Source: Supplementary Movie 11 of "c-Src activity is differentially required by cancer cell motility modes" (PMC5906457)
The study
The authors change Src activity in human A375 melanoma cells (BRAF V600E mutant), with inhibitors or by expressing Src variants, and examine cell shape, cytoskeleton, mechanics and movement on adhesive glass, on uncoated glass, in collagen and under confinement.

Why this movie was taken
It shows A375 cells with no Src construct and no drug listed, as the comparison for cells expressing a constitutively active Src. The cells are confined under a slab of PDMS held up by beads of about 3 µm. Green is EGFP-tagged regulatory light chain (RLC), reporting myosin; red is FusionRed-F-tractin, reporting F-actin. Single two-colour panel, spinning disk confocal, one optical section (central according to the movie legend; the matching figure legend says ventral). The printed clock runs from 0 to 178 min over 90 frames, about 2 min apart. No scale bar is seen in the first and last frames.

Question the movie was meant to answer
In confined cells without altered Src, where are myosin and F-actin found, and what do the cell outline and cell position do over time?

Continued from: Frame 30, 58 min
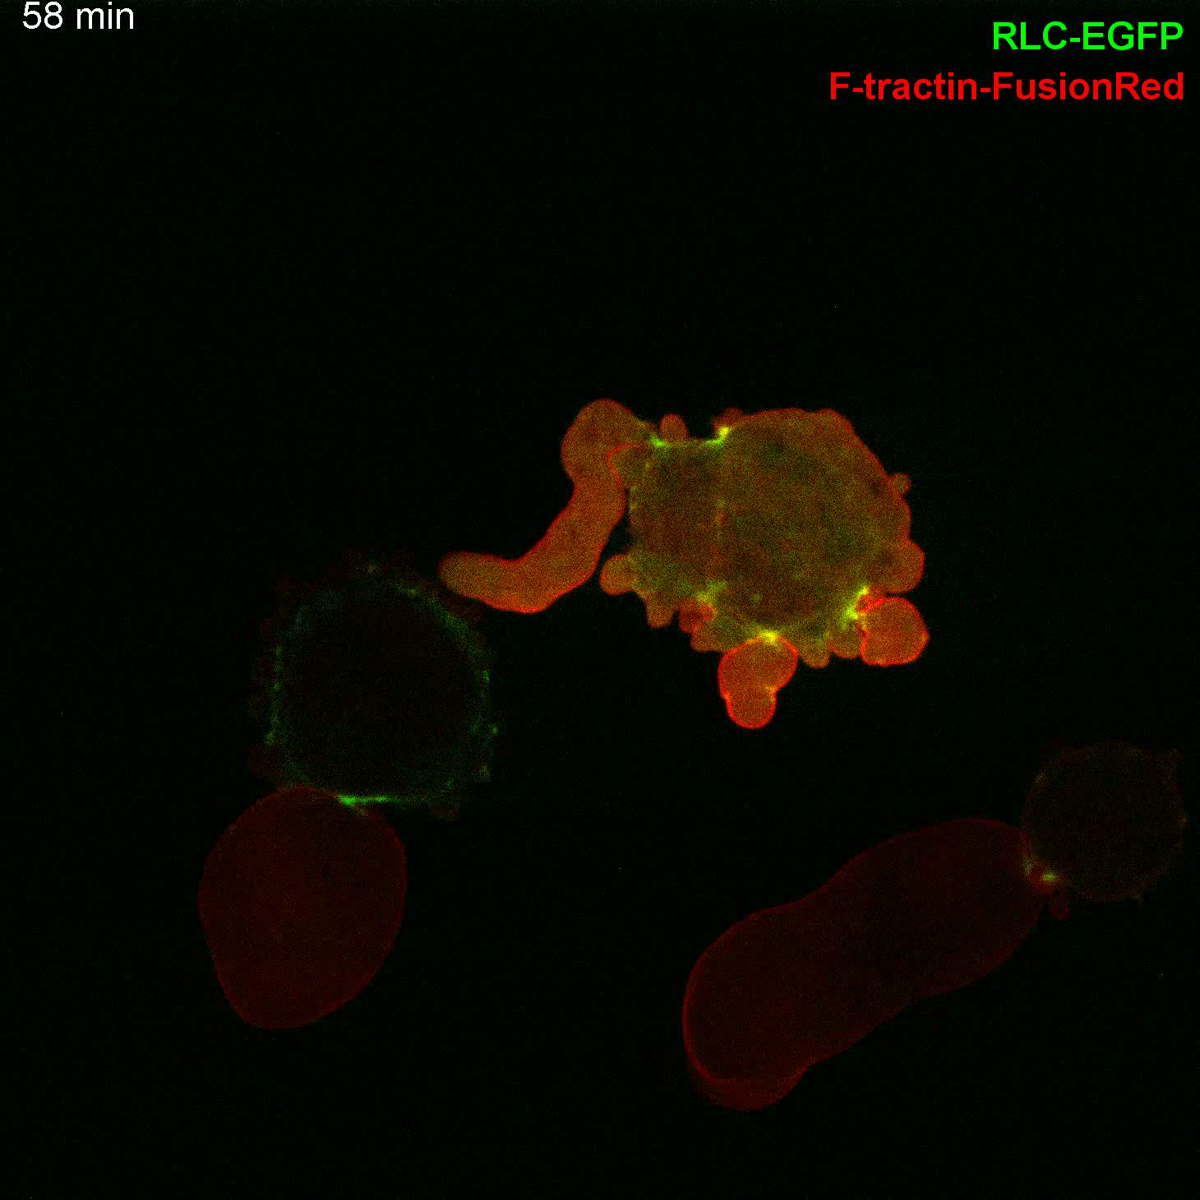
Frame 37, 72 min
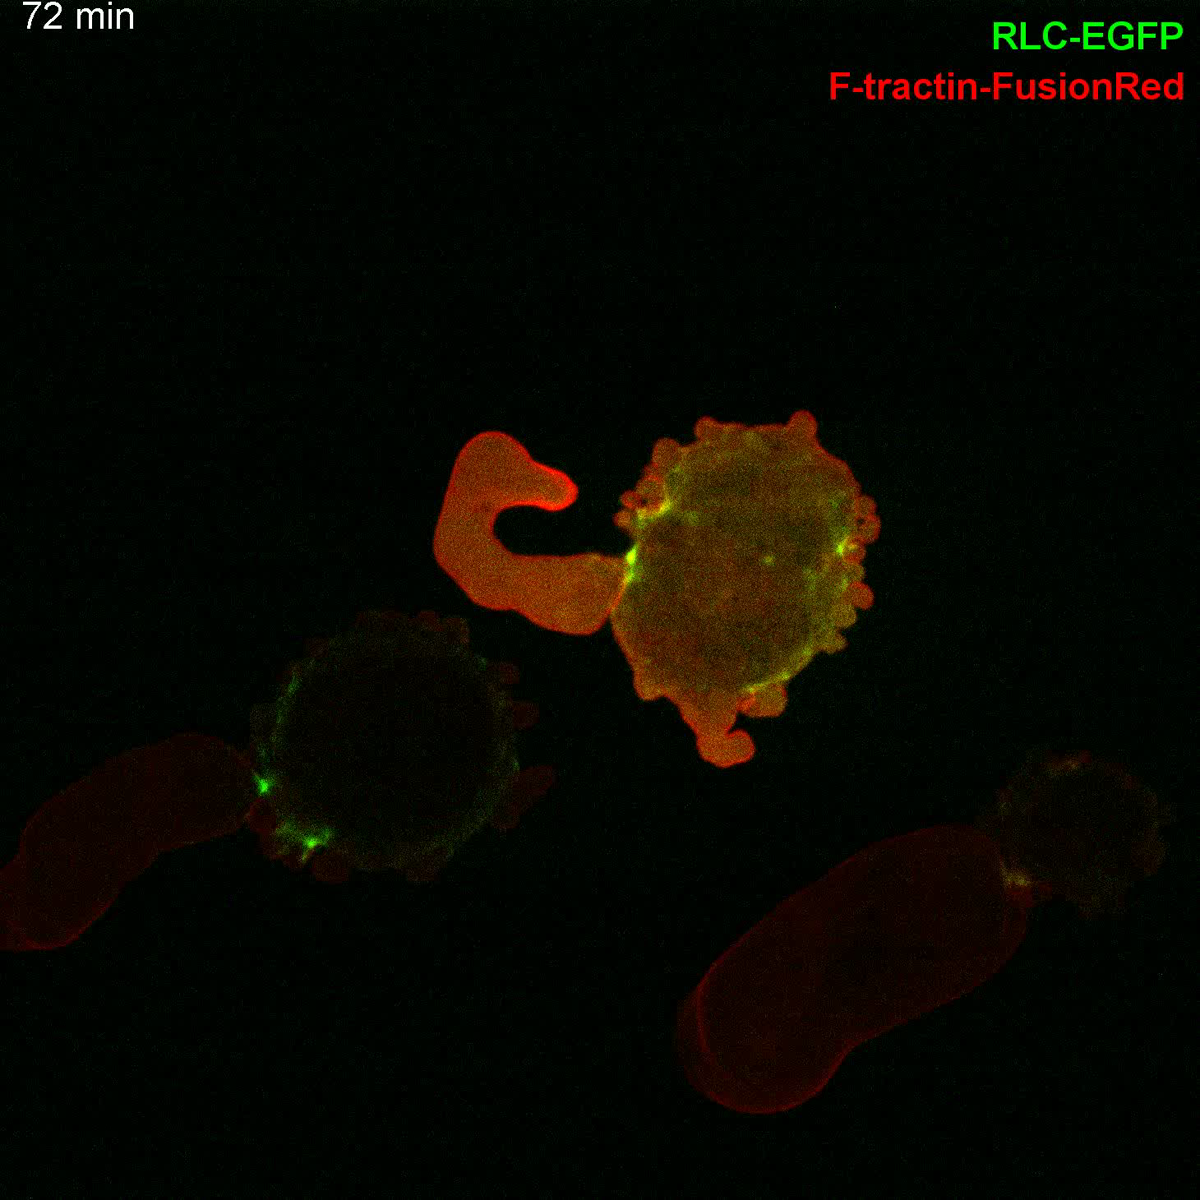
The left cell finally gives up its long-lived outlet and opens another. Its oval bleb shrinks gradually from 60 to 64 min. By 68 min a second bleb has opened on its far side, and by 72 min this is long while the first is reduced to RLC foci at the margin. The first emptied without obvious RLC along its rim, so sparse rim myosin does not guarantee persistence, as I suggested; it probably drained into the newly opened outlet. The body shifts about a quarter of its width toward the shrinking bleb, but the outlet switch breaks that direction.

The central cell's RLC-necked blebs collapse by 60 min, and RLC then forms a long arc along that flank. Its long bleb becomes squat with a strong F-tractin rim, then gives way to two neighbouring blebs. One empties by 70 min; the other hooks around an RLC-marked neck. This polarity lasts longer than before, yet the body moves only slightly.

The edge cell keeps its bleb, again with a dim tip cap.

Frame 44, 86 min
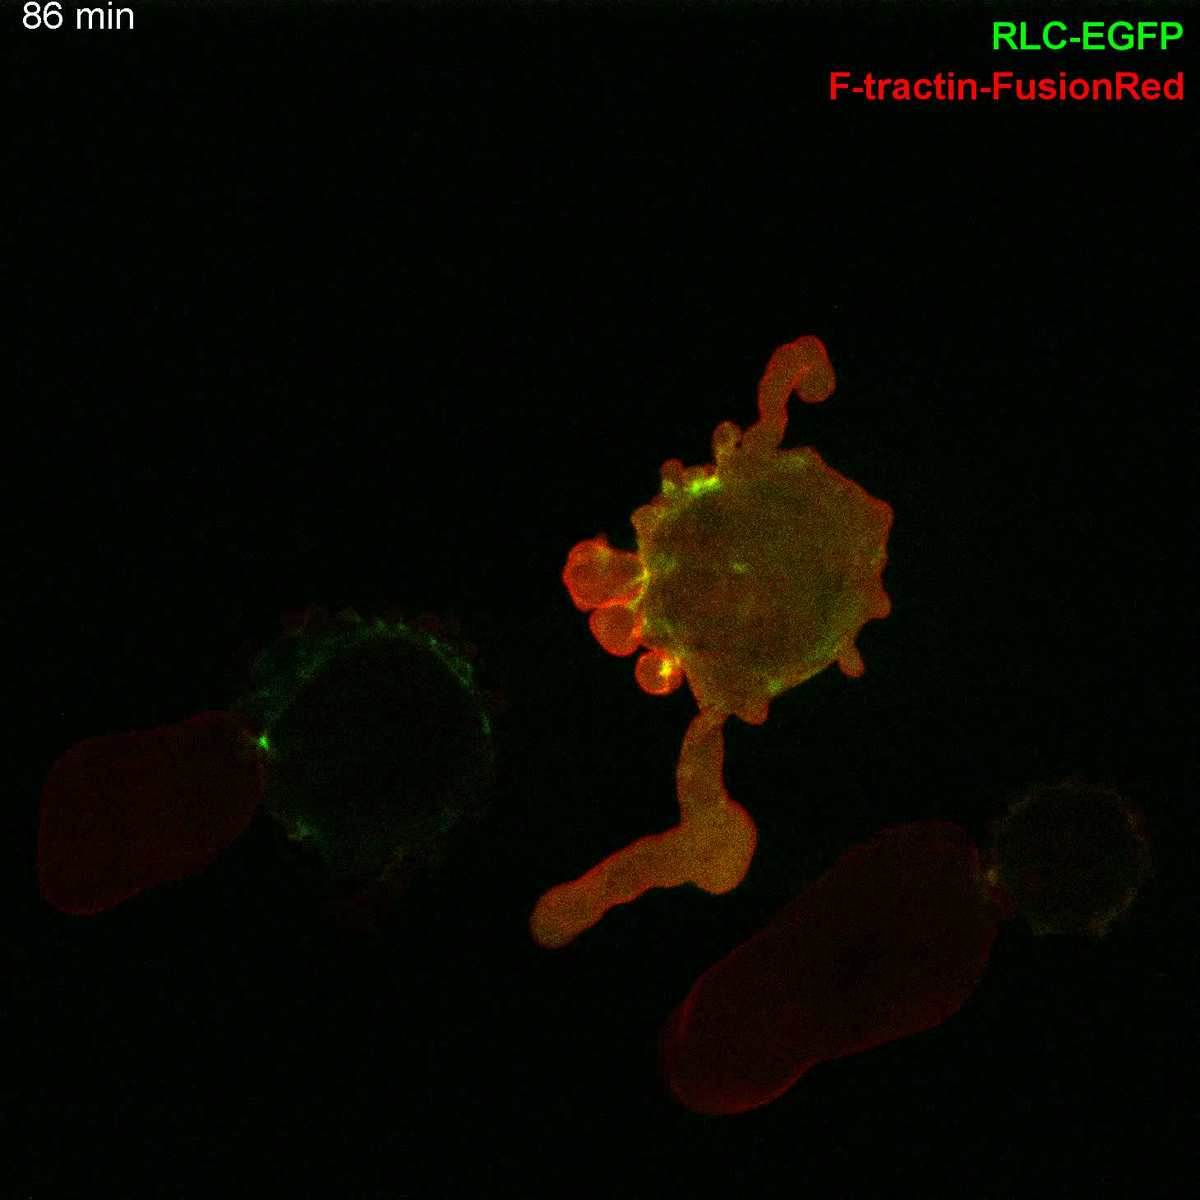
The central cell runs through two overlapping rounds of bleb turnover in place. Its hooked bleb folds and shrinks toward the body by 76 min while two thin blebs open on the lower flank, the newest with a faint rim. By 80 min a narrow bleb faces the left cell and a longer one extends below, both with RLC-marked necks. F-tractin-rich strands with RLC then gather at the first neck, and both blebs shorten into lobes with bright F-tractin rims, some holding RLC inside, as expected if myosin contracts rebuilt cortex.

At 84 min, with both outlets shrunken, small blebs crowd the margin. Within 2 min two long blebs open on opposite flanks, and the margin between them becomes smoother and angular. This is compatible with small blebs venting pressure until larger outlets relieve it.

The left cell's bleb shortens and broadens as RLC becomes more prominent on the opposite margin, without clear migration. The edge cell keeps its large bleb, and its body creeps a little further toward it. Since 44 min these small shifts have all pointed the same way and add up to just under half a body width, so slow, bleb-directed movement has probably begun there.

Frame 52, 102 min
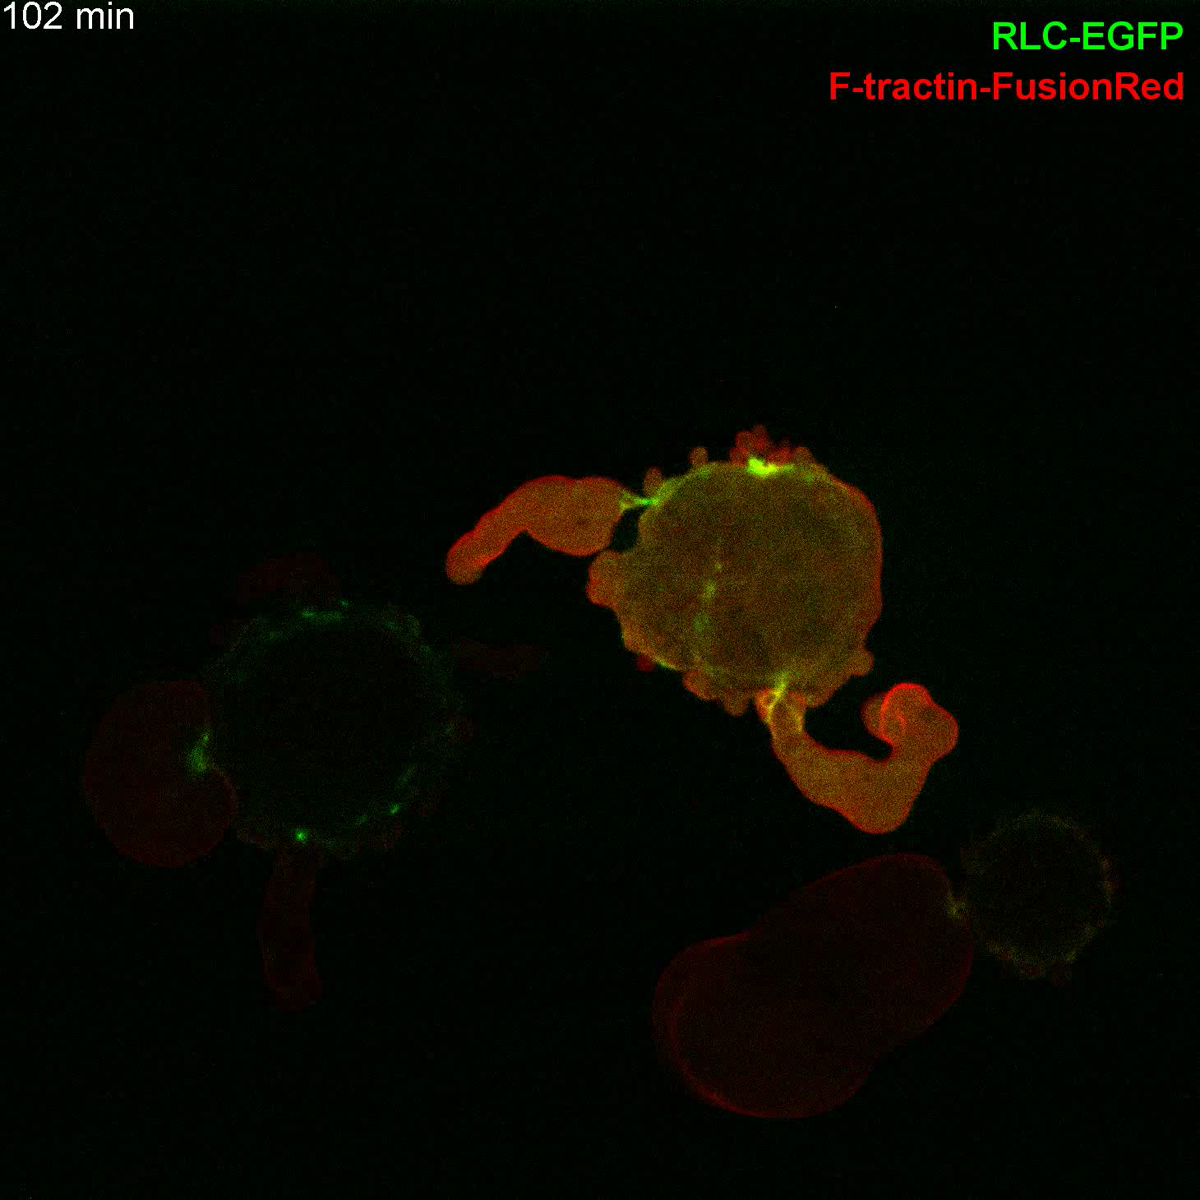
The central cell keeps recycling pressure around its margin without travelling, while the neighbours' bodies creep toward their large blebs. Its F-tractin-rich lobes collapse to remnants outside an RLC arc by 88 min, as expected if myosin contracts rebuilt cortex. The long bleb that opened below them thickens, is probably the bright-rimmed lobe beside the arc by 92 min, and is crumpled remnants by 96 min. A thin bleb on a narrow neck has already opened next to it, and another fills on the upper flank by 94 min. Between 100 and 102 min, a round bleb above an RLC focus crumples as a thin neighbouring one swells, supporting local fluid transfer. The swollen bleb now hangs on a narrow, RLC-rich neck. A second long bleb has RLC and F-tractin strands across its neck and a bright, hooked tip.

The edge cell's body shifts by roughly a third of its width, continuing its earlier direction, and the left cell's by less, as their blebs shorten. The edge bleb's far end barely advances meanwhile, so this stretch alone could be contraction toward the bleb rather than migration. The left cell also opens extra, fainter blebs elsewhere.

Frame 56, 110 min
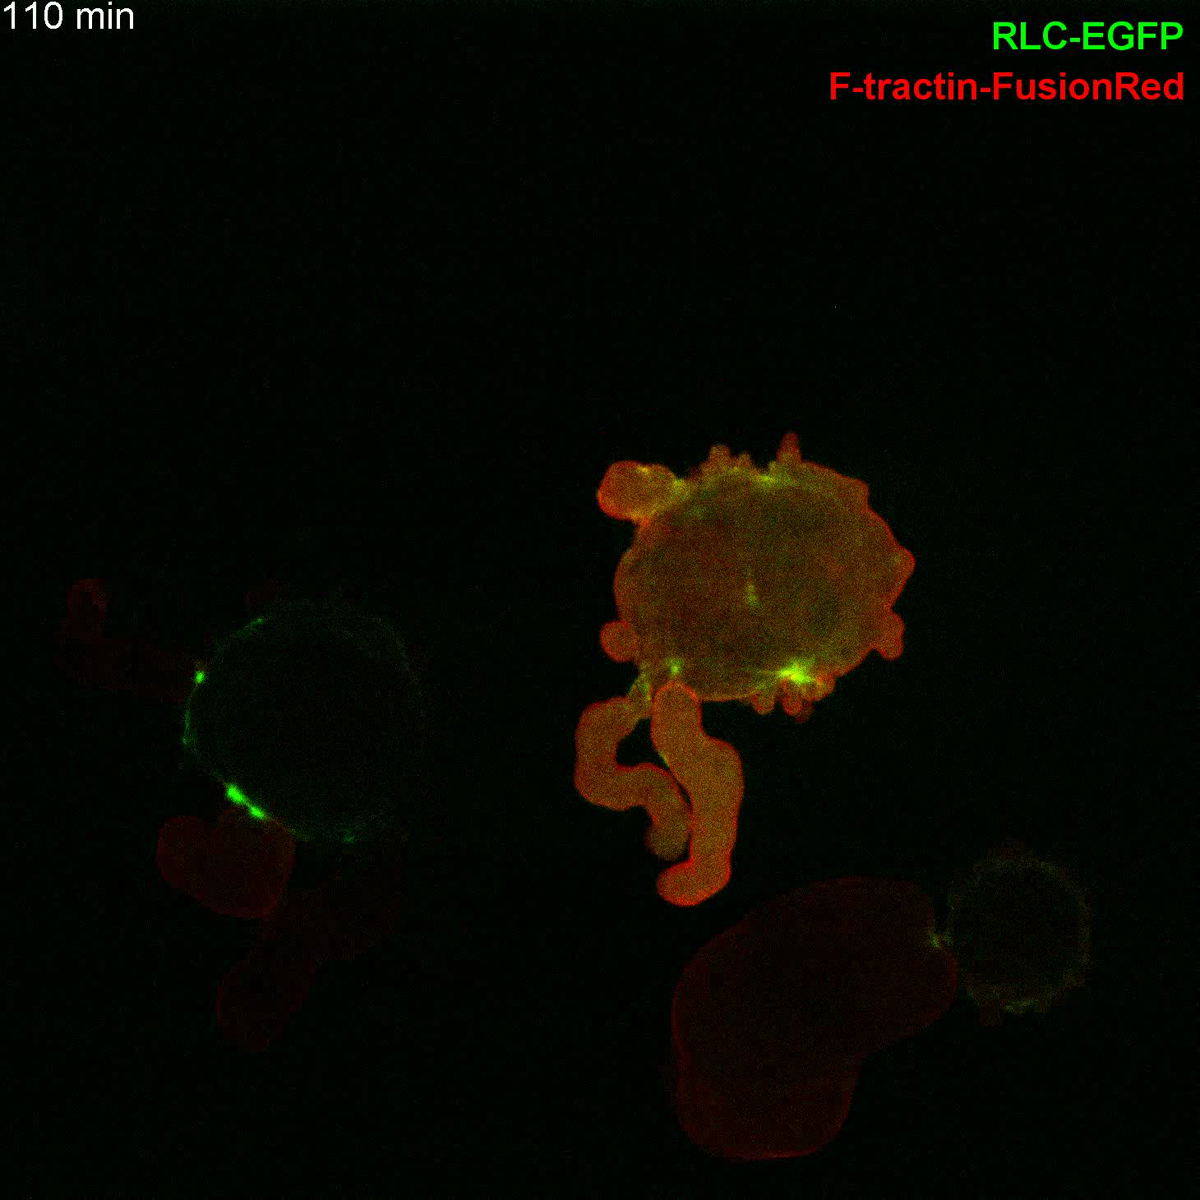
The central cell runs another bleb cycle, moving its outlets to its lower flank while its body shifts only slightly. Both long blebs become squat lobes with strong F-tractin rims by 106 min, when small blebs crowd most of the margin. As one lobe crumples, with F-tractin and RLC inside, a thin bleb opens near the other flank by 108 min. By 110 min that lobe has collapsed to an RLC focus and the other is a knob containing both markers, while two long blebs extend side by side and parts of the margin are smoother. This again fits contracting, rebuilt cortex pushing cytoplasm to weaker sites. The narrow RLC-rich neck had broadened by 104 min, so such constriction is reversible.

The left cell empties its large bleb by 106 min. RLC then forms an arc along that flank, and the body creeps into the vacated space as several new blebs open, including a faint one on its underside. The edge cell's body moves by roughly a quarter of its width while its large bleb elongates and bends. Since 44 min it has covered about one body width in a single direction, so this cell is travelling slowly, bleb first, while the other two are not clearly doing so.

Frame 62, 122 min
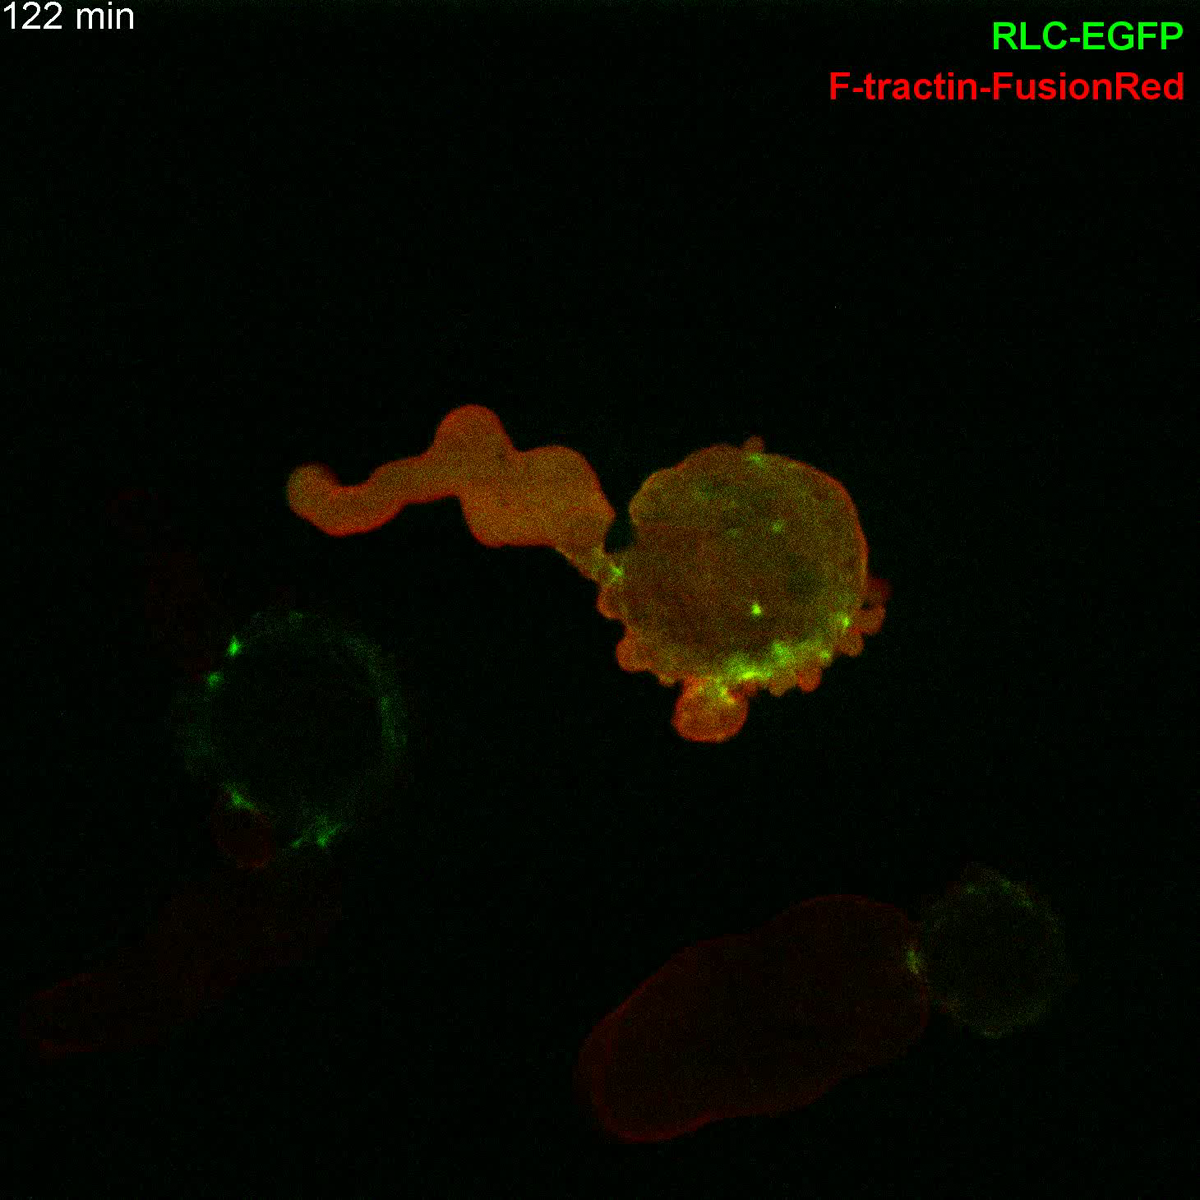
The central cell finishes another bleb cycle and switches its main outlet from the lower flank to the side facing the left cell, with only a slight body shift. The lower pair empties out of step: one is an F-tractin-rich lobe by 114 min, while its neighbour lengthens, gains a stronger rim and shortens by 118 min. A squat lobe has by then appeared on the side facing the left cell; by 120 min a long bleb extends there, and it swings around an RLC-marked neck as the remaining lower bleb shrinks to a knob with both markers at its base. This again fits rebuilt cortex contracting and cytoplasm refilling elsewhere. Small blebs now persist mainly along the RLC-rich lower arc while the opposite margin smooths, so local contraction probably adds to whole-cell pressure in producing them.

The left cell pools its cytoplasm again: the faint bleb on its underside grows to about the size of the body, while the continuous RLC arc breaks into scattered foci, some at the new neck. The edge cell's bleb swings and its far end moves forward, and the body follows it by about a quarter of its width. Body and bleb thus advance together here.

